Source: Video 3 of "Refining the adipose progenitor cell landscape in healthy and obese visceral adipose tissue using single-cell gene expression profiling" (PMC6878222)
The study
The authors sort adipose progenitor cells from the epididymal (visceral) fat pads of adult male FVB mice, group them by single-cell RNA sequencing, and compare how the groups grow and differentiate in culture.

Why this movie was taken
It is one of five matching movies, one per sorted subpopulation. This one is cluster 4, isolated by surface markers (CD55 low, CD9 low to mid, CD81 high). Cells were grown to full confluence in a 96-well plate, then switched to adipocyte differentiation medium (insulin, rosiglitazone, serum). A single field was imaged live in an IncuCyte ZOOM: grey is the transmitted-light view of the cells, red is BODIPY 558/568 C12, a fluorescent lipid stain present in the medium. The printed clock gives time after induction, from day 0, 0:00 to day 6, 9:26, over about 44 frames (about 3.5 h apart on average). Field 1.70 x 1.27 mm; scale bar 300 µm. The donor mice's diet is not stated for this movie.

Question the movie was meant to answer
Do these cells accumulate stained lipid after induction, and if so when, in how many cells, and with what change in cell appearance?

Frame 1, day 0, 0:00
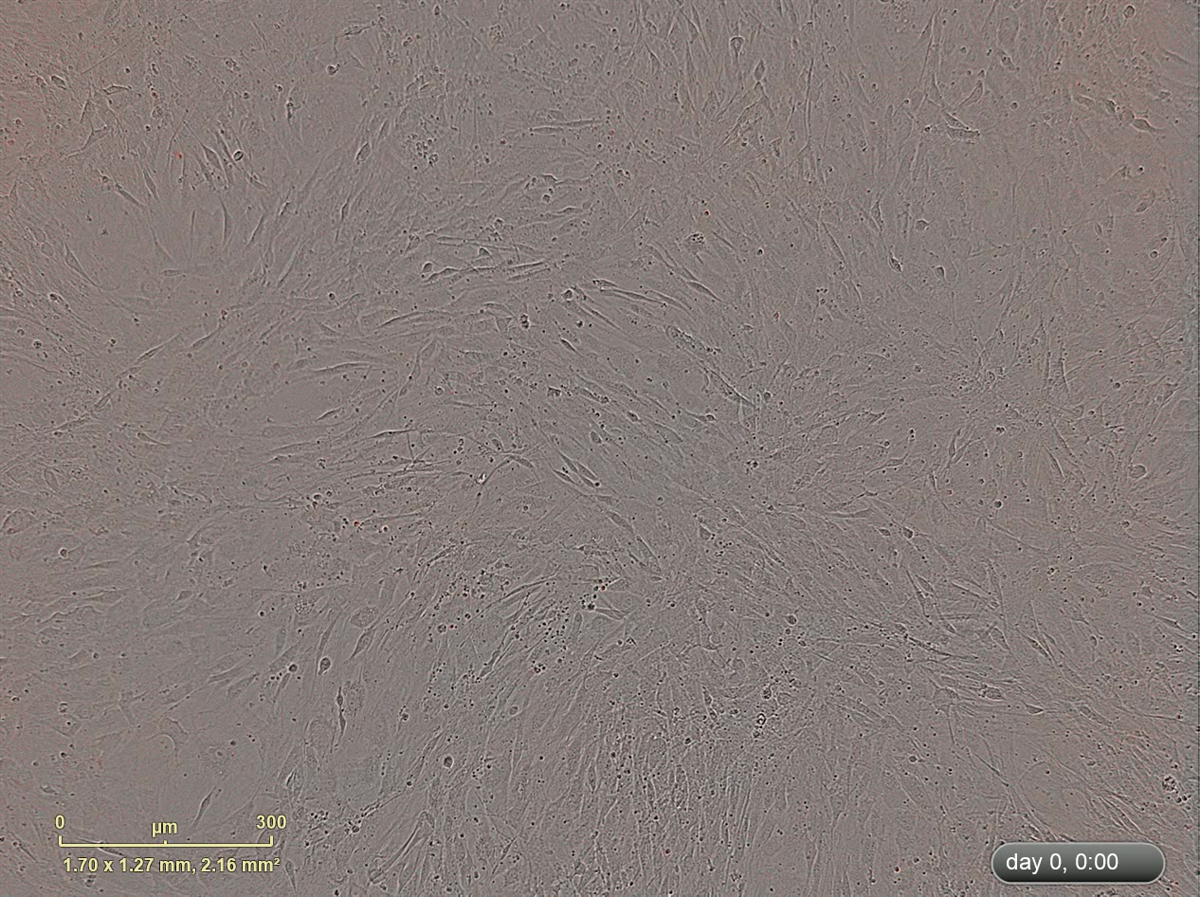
These cells are adipose progenitors, the fibroblast-like stromal cells that supply new fat cells to visceral fat, here sorted as the CD55-low, CD81-high cluster 4. In other progenitor cultures, rosiglitazone activates PPARγ, which together with C/EBPα switches on genes for fatty-acid uptake, triglyceride synthesis and droplet coating. Insulin adds glucose uptake and lipogenesis and restrains lipolysis. BODIPY C12 is a fatty-acid analogue that cells can import, esterify and store, so bright puncta should report lipid storage rather than PPARγ activity itself. The movie asks whether this cluster commits, how soon, and whether most cells or only a few respond.

At induction, the cells form a confluent, undifferentiated sheet. Most are thin, elongated spindles, locally aligned with their neighbours in sweeping streams, as crowded fibroblasts typically pack. Almost no cell holds concentrated BODIPY; the faint haze toward the field edges is probably dye in the medium or uneven background, not stored lipid. Small dark granules cluster among cells below the centre, but they mostly lack stain, so they could be vesicles, debris or dying cells as easily as early droplets. A few rounded cells may be dividing, dying or loosely attached. The starting point is therefore essentially lipid-free progenitors.

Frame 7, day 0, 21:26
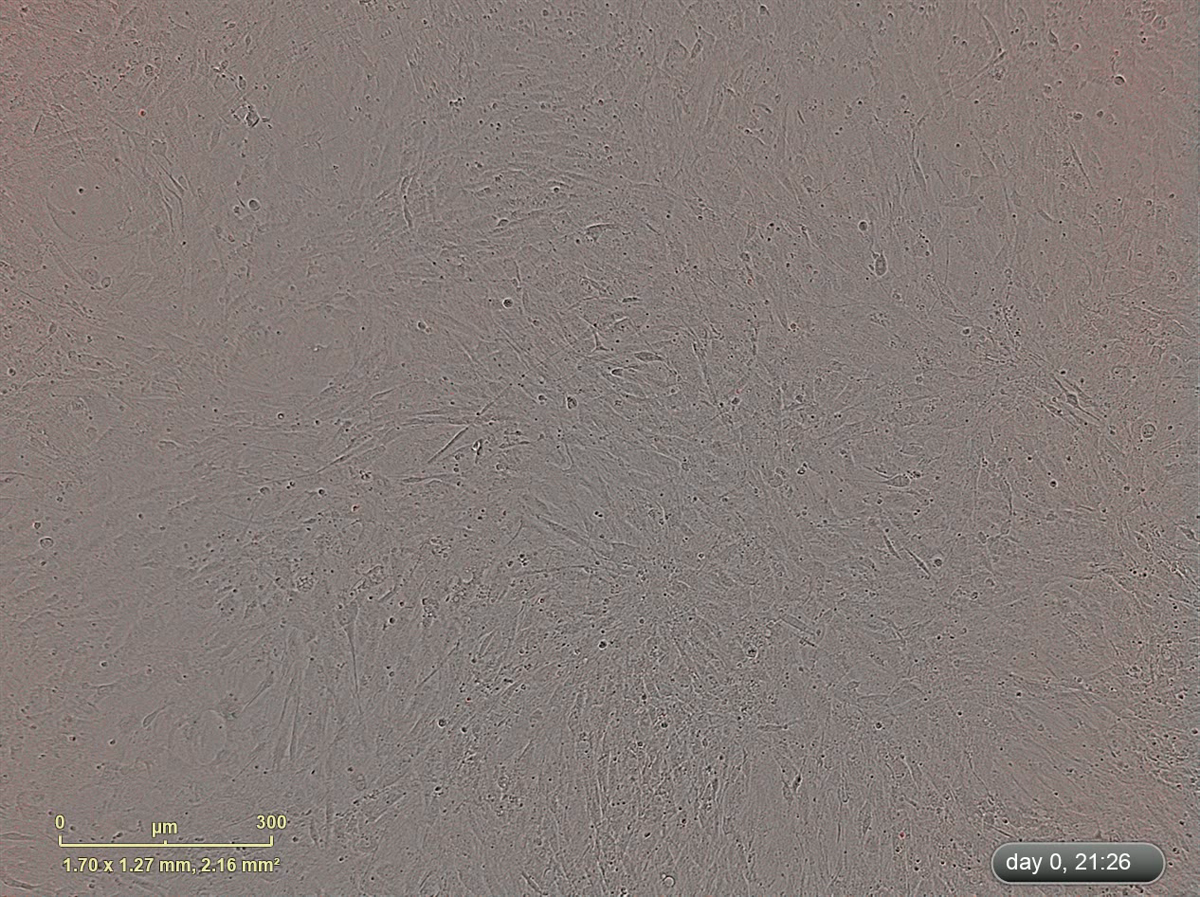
The progenitors spend most of the first day without building a visible lipid store: no cell gains a persistent cluster of BODIPY-bright droplets, and the haze toward the edges does not resolve into cells. Uptake below detection remains possible. A lag is expected, because PPARγ, bound by rosiglitazone, must first raise the transcripts and proteins for fatty-acid import, esterification and droplet coating. Any such programme is still invisible here.

The sheet does change in texture. Cells keep shifting within their streams, and by 21 h fewer stand out as sharply outlined spindles, so the layer looks smoother and more continuous. The cells have probably spread and flattened against one another, although focus varies enough to account for some of this. In 3T3-L1 cells, induction can trigger a round of division. Scattered rounded cells here show no clear mitotic wave, but images hours apart would miss most divisions. The granules below the centre have not become stained droplets, which weakens the early-lipid reading.

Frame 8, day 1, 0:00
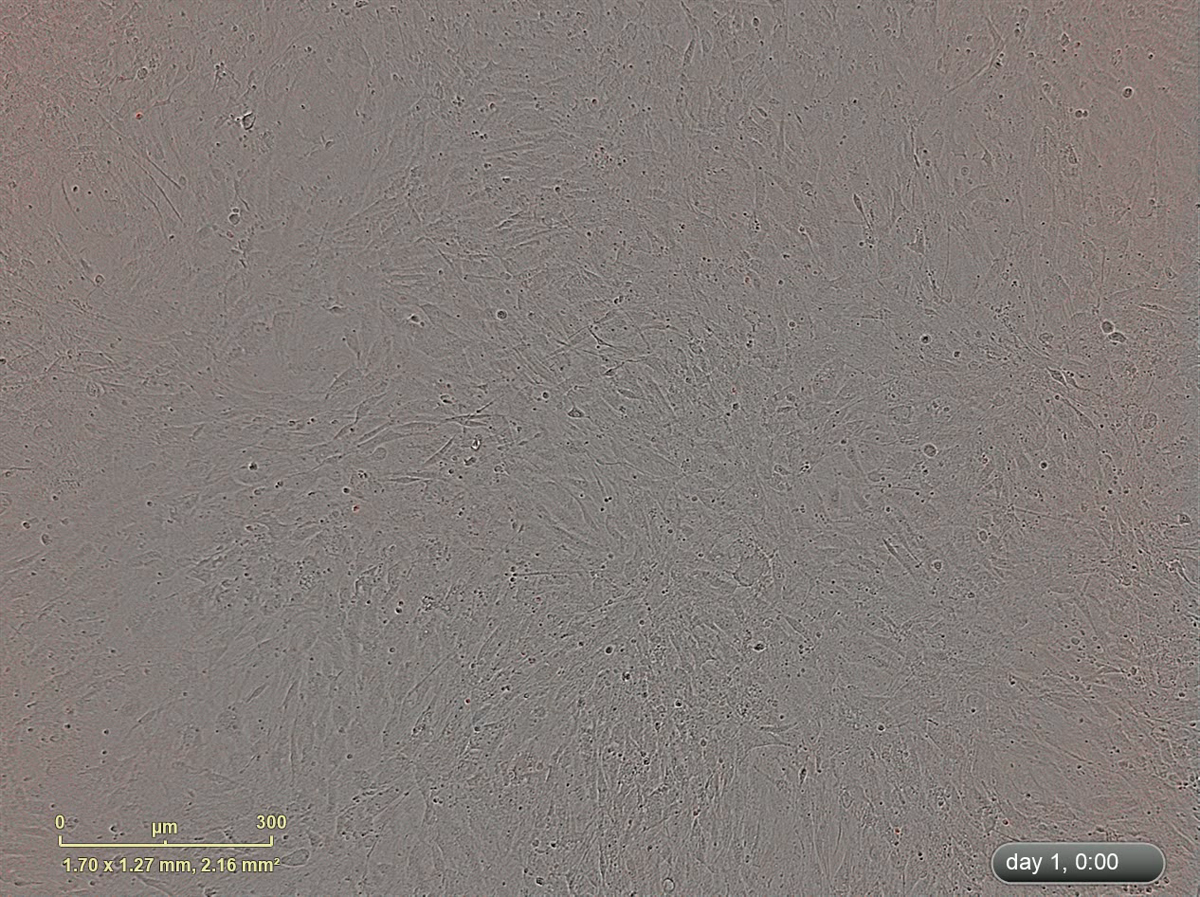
The progenitors remain in the lag before visible fat storage: at 24 h no cell has filled with BODIPY-bright droplets, and the few stained specks are isolated. PPARγ-driven transcription may already be under way, but this readout would not reveal it.

Individual cells are still active within the crowded sheet. Toward the right side, two rounded cells now sit pressed together where no such pair stood 2.5 h earlier, and another rounded cell appears nearer the middle of the field. The pair could be daughters of a recent division, since fibroblasts round up for mitosis and re-spread within an hour or so, but two detaching or dying cells would look similar. Even if it is a division, it is one event among many quiet neighbours, so it does not show a synchronous post-induction round of division. The aligned streams otherwise keep their spindle form.

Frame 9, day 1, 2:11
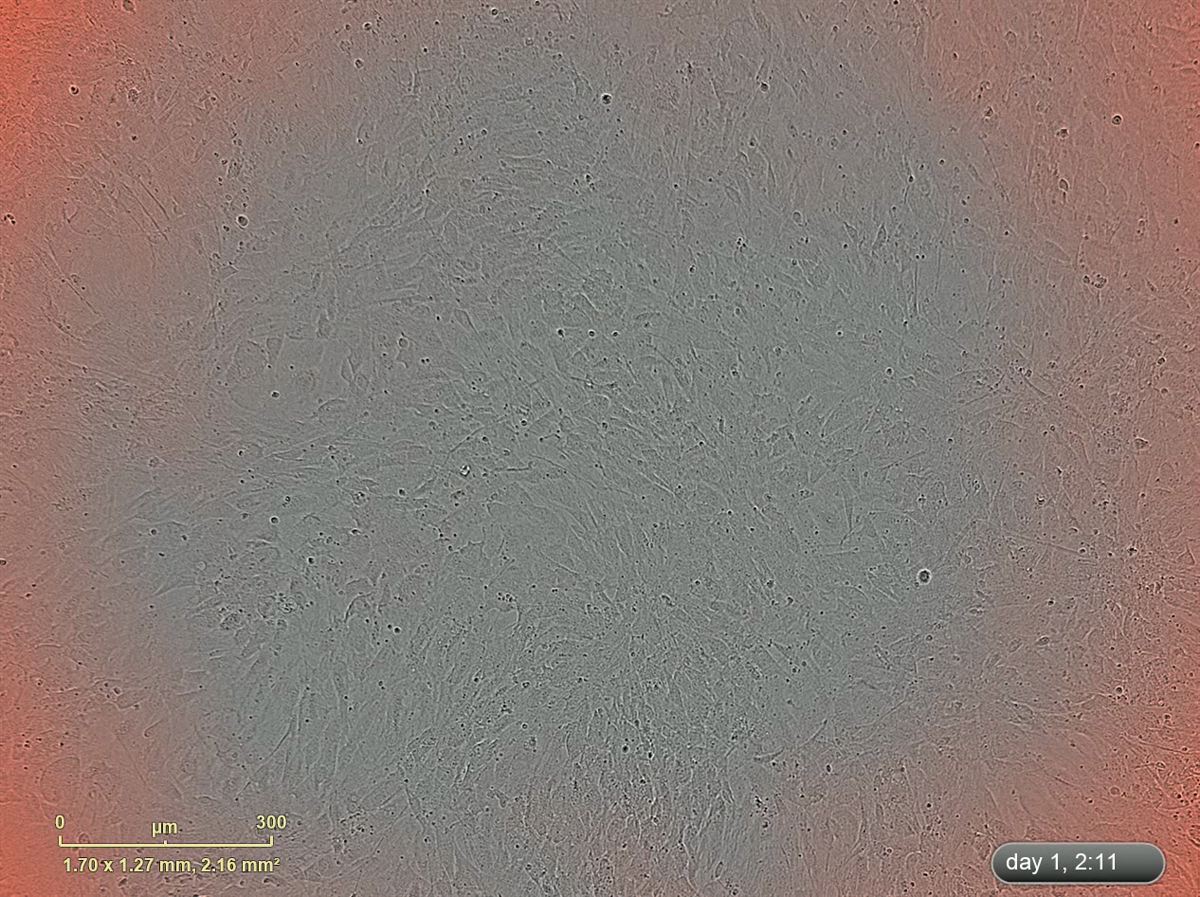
The progenitors have not begun visible lipid storage. BODIPY signal rises sharply around the field margins in about two hours, but as a smooth gradient that crosses cell borders without picking out droplets or individual cells. Adipogenic uptake should instead concentrate stain inside responding cells, so this is most likely dye in the medium or an uneven fluorescence background. In the matching wells of other clusters a haze of the same shape and strength is present within hours of induction, so it is not a response of these cells. Its late arrival here could mean that dyed medium reached this well only about a day in; if so, the absence of stain during the first day says little about lipid, and the cells' real exposure to the adipogenic medium could be shorter than the clock implies.

The whole field also jumps by about 40 µm, which fits the plate being handled. The adherent sheet keeps its aligned spindle streams, while many small rounded bodies have moved independently or vanished, so some were loosely attached cells or debris. The isolated stained specks noted at 24 h are no longer evident, so they were probably not early lipid stores. The rounded pair on the right is gone from its place; re-spreading after division and detachment both remain possible. Any PPARγ-driven programme is still hidden from this readout.

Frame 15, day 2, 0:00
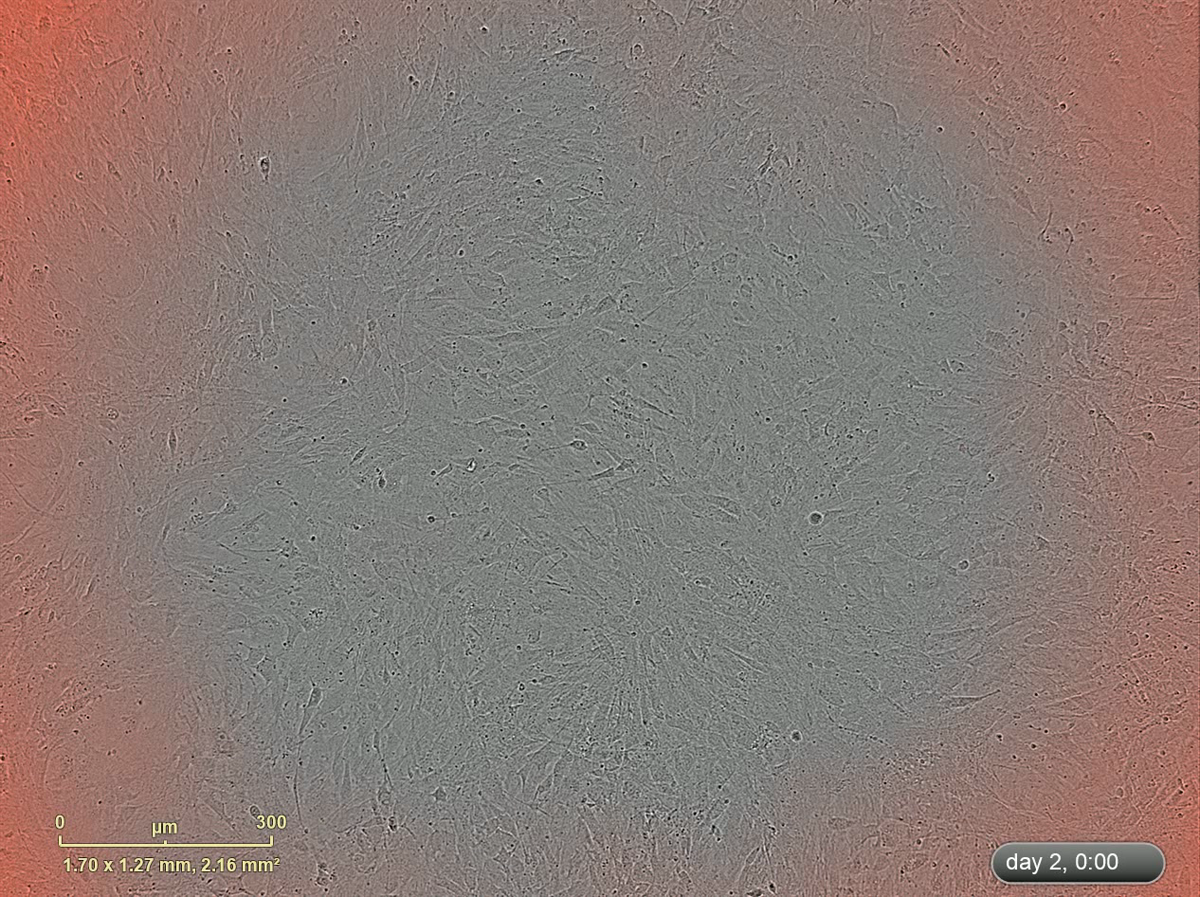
The progenitors remain without a clear lipid store two days after induction, so this cluster shows no early wave of adipogenesis. The sheet stays confluent and made of aligned spindles, with no widespread rounding into adipocyte-like cells. BODIPY haze at the margins has persisted for about 22 h, but its patches shift between time points without settling into cells, which supports a background or medium source.

One local change deserves following. Near the lower right edge of the sheet, a tight cluster of refractile granules appears by about 17 h into day 1 and is still there at 48 h. Early droplets in a first responding cell would look like this, since droplets can be seen before much dye accumulates in them, but its stain does not rise clearly above the haze, so vacuoles or a dying cell remain possible.

A rounded cell right of centre, probably the same one drifting, stays round throughout. Mitosis would be over much sooner, so it is more likely loosely attached or dead.

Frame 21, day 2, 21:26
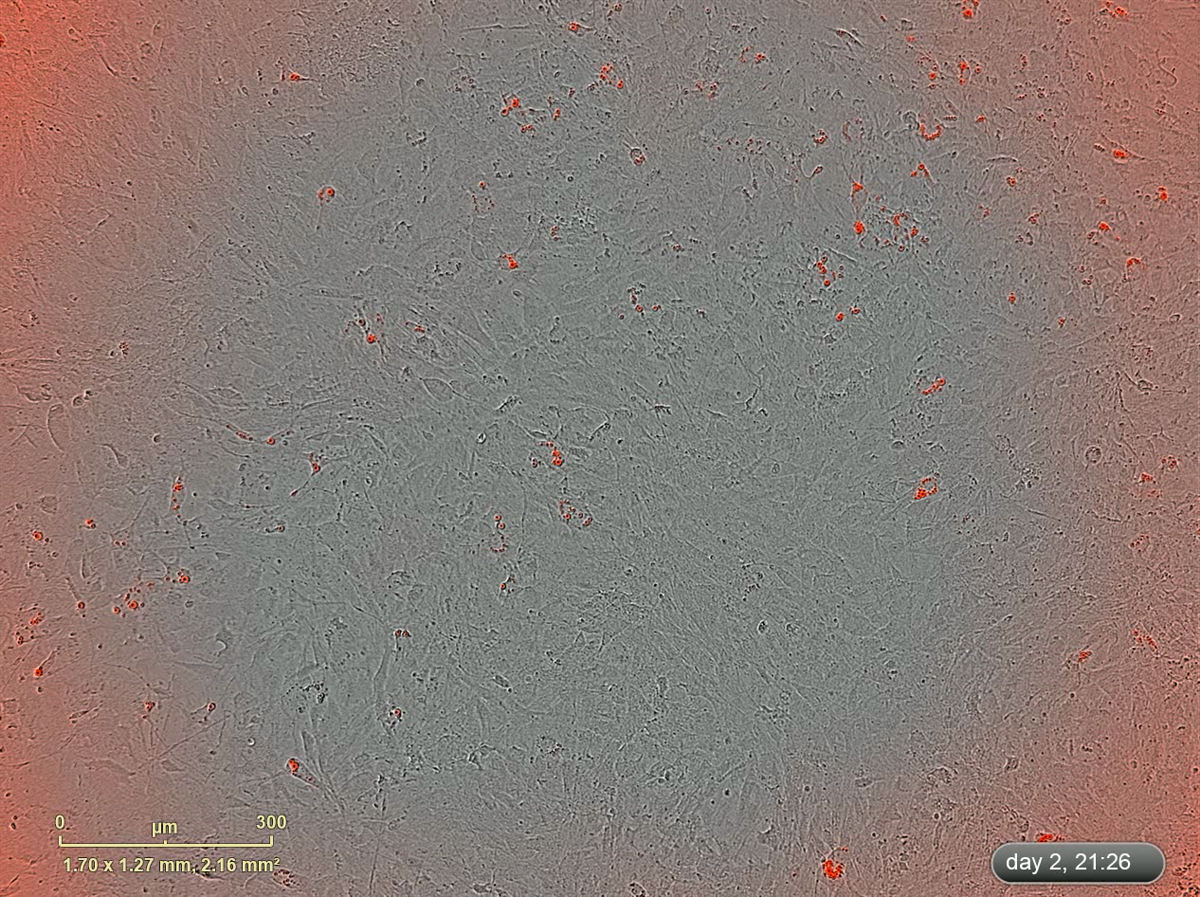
The progenitors have begun storing lipid, ending a lag of a little under two and a half days. The first compact BODIPY-bright spots appear near 9 h into day 2, and by 21 h about fifty cells carry them, still a small minority of the sheet. The stain now sits in discrete intracellular clusters, some ringing an unstained centre that is probably the nucleus. This fits small droplets filling with esterified fatty acid, as expected once PPARγ targets for fatty-acid uptake, triglyceride synthesis and droplet coating have accumulated.

Droplets seem to form before they hold detectable dye. Between the centre and the upper right edge, dark granules gather without stain at 9 h, take faint stain by 13 h and are clearly stained by 17 to 21 h. Other granule clusters are still pale, so stain trails storage by several hours and undercounts responders.

Onset is scattered and asynchronous: stained cells lie beside unstained spindles, with few in the lower central sheet. In preadipocyte lines, cells pass an all-or-none PPARγ–C/EBP switch before lipid accumulates [PMC4959269], so neighbours here probably crossed it at different times or not at all. The granular cluster flagged at 48 h shows no stained cell at its site, weakening its reading as a first responder.

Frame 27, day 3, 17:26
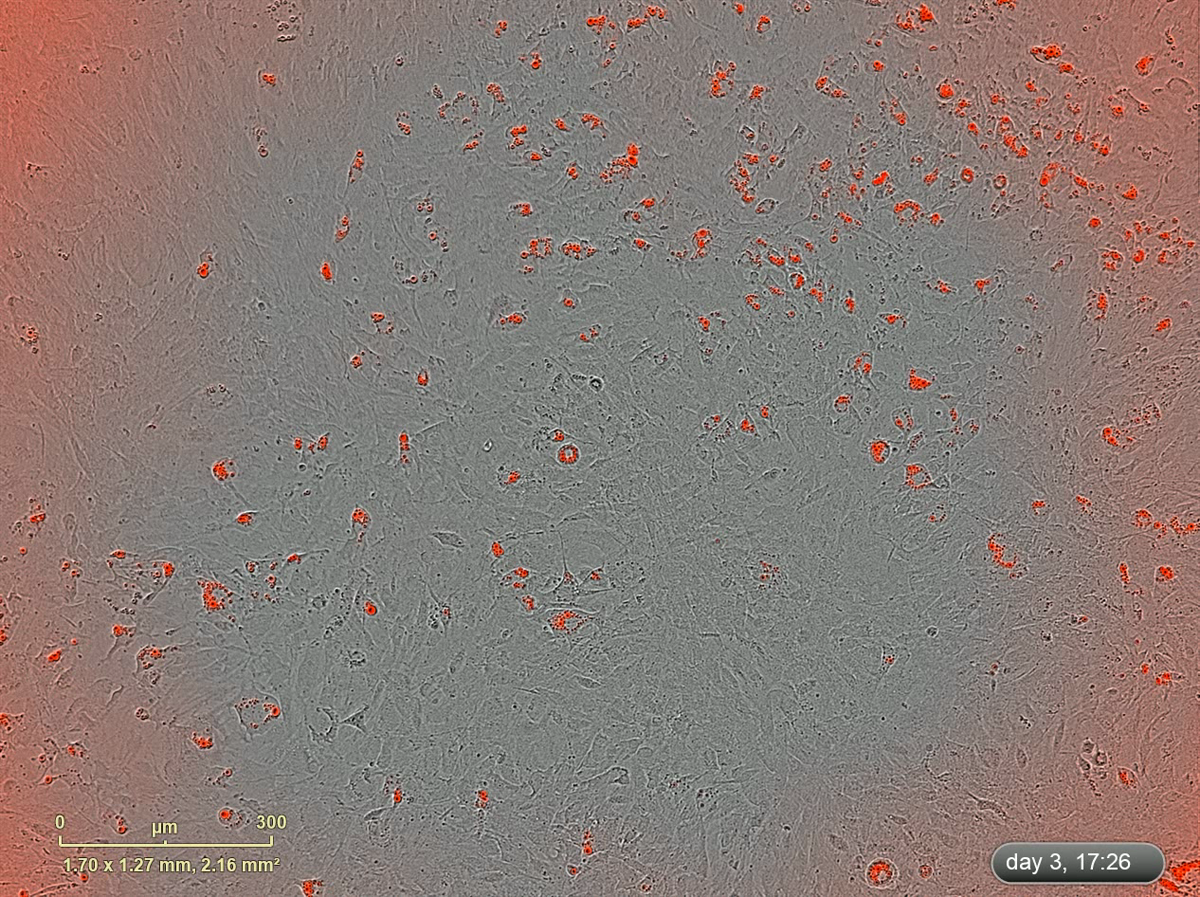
The progenitors move from scattered onset into broad lipid accumulation: cells with BODIPY-bright clusters rise from several dozen to well over a hundred, though unstained spindles still dominate. Recruitment looks fastest up to about 9 h into day 3. Early responders keep their stain and add to it, as in a cell on the right whose few puncta become a dense droplet mass, so this is sustained storage rather than transient uptake. PPARγ and C/EBPα reinforcing each other probably hold these cells in the adipogenic state.

Responders also become compact or rounded, with many small droplets packed around an unstained, probably nuclear, centre. Such rounding accompanies actin and matrix remodelling in other adipogenic cultures. The cells are still multilocular, as expected of immature adipocytes in culture.

Response remains regional, densest toward the upper right and sparse in the lower central sheet. The upper-left corner has the strongest haze but few stained cells, so background does not explain this; local density, signalling or inherited commitment might.

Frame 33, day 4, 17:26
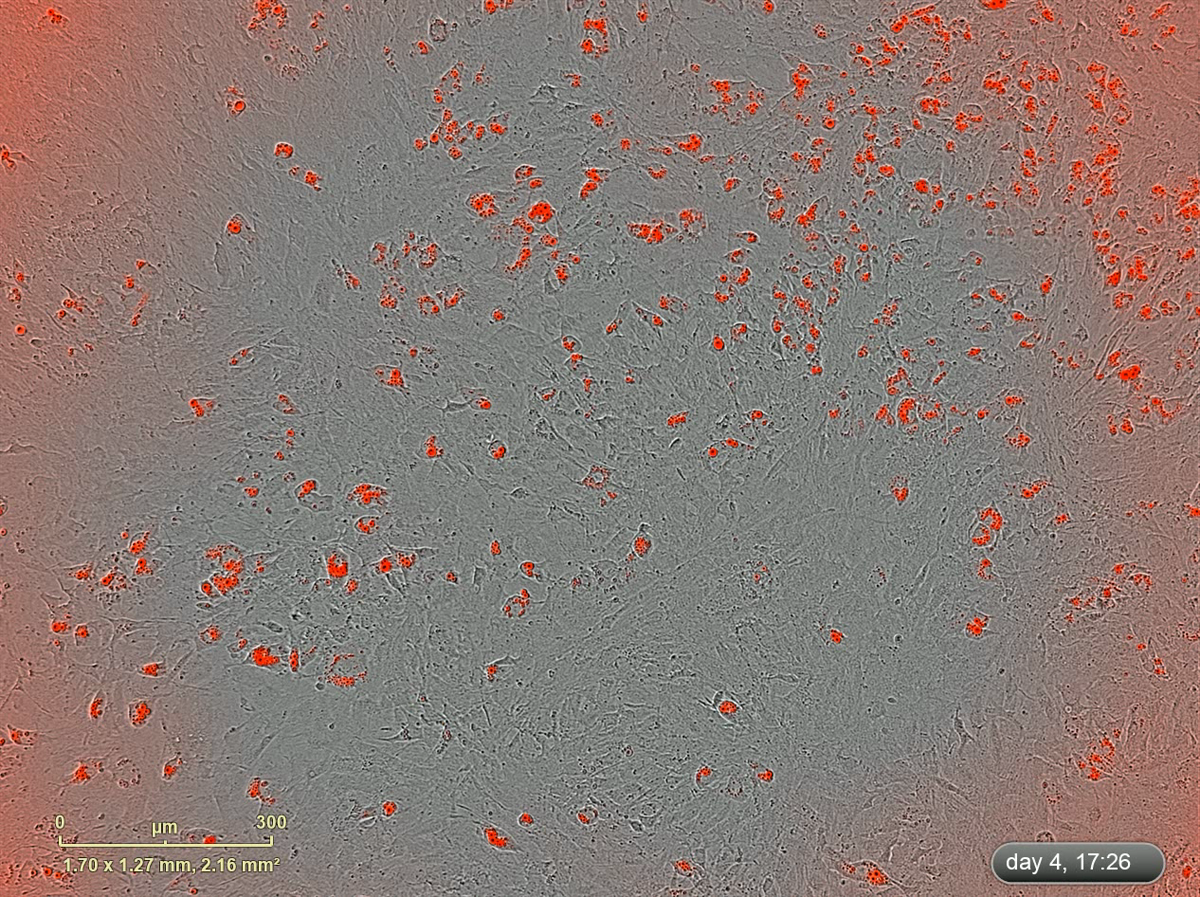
The progenitors keep entering lipid storage while earlier responders enlarge their stores. BODIPY-loaded cells increase clearly over the day, from about 160 separable clusters to about 260, and the stained area roughly doubles, although unstained spindles still occupy much of the sheet. Many responders now hold dense masses of stained droplets rather than a few puncta. Continued fatty-acid import and triglyceride synthesis under insulin and rosiglitazone probably outpace lipolysis, but dye accumulation is not a direct measure of triglyceride mass.

Storing lipid does not immobilise these cells. Loaded cells change neighbours between time points, and some gather into tight groups, as at the right and lower left. The lower central sheet gains only a few; one appears to travel in from the centre already stained, so migration as well as local differentiation can fill this region.

The upper right still holds about two fifths of the responders, no larger a share than a day earlier, because the left side and the upper left corner recruit too. The pattern fits regions starting at different times under local density or signalling, and does not exclude inherited commitment. Cells remain multilocular, and the asynchrony persists: heavily loaded cells still sit beside lightly stained or unstained ones.

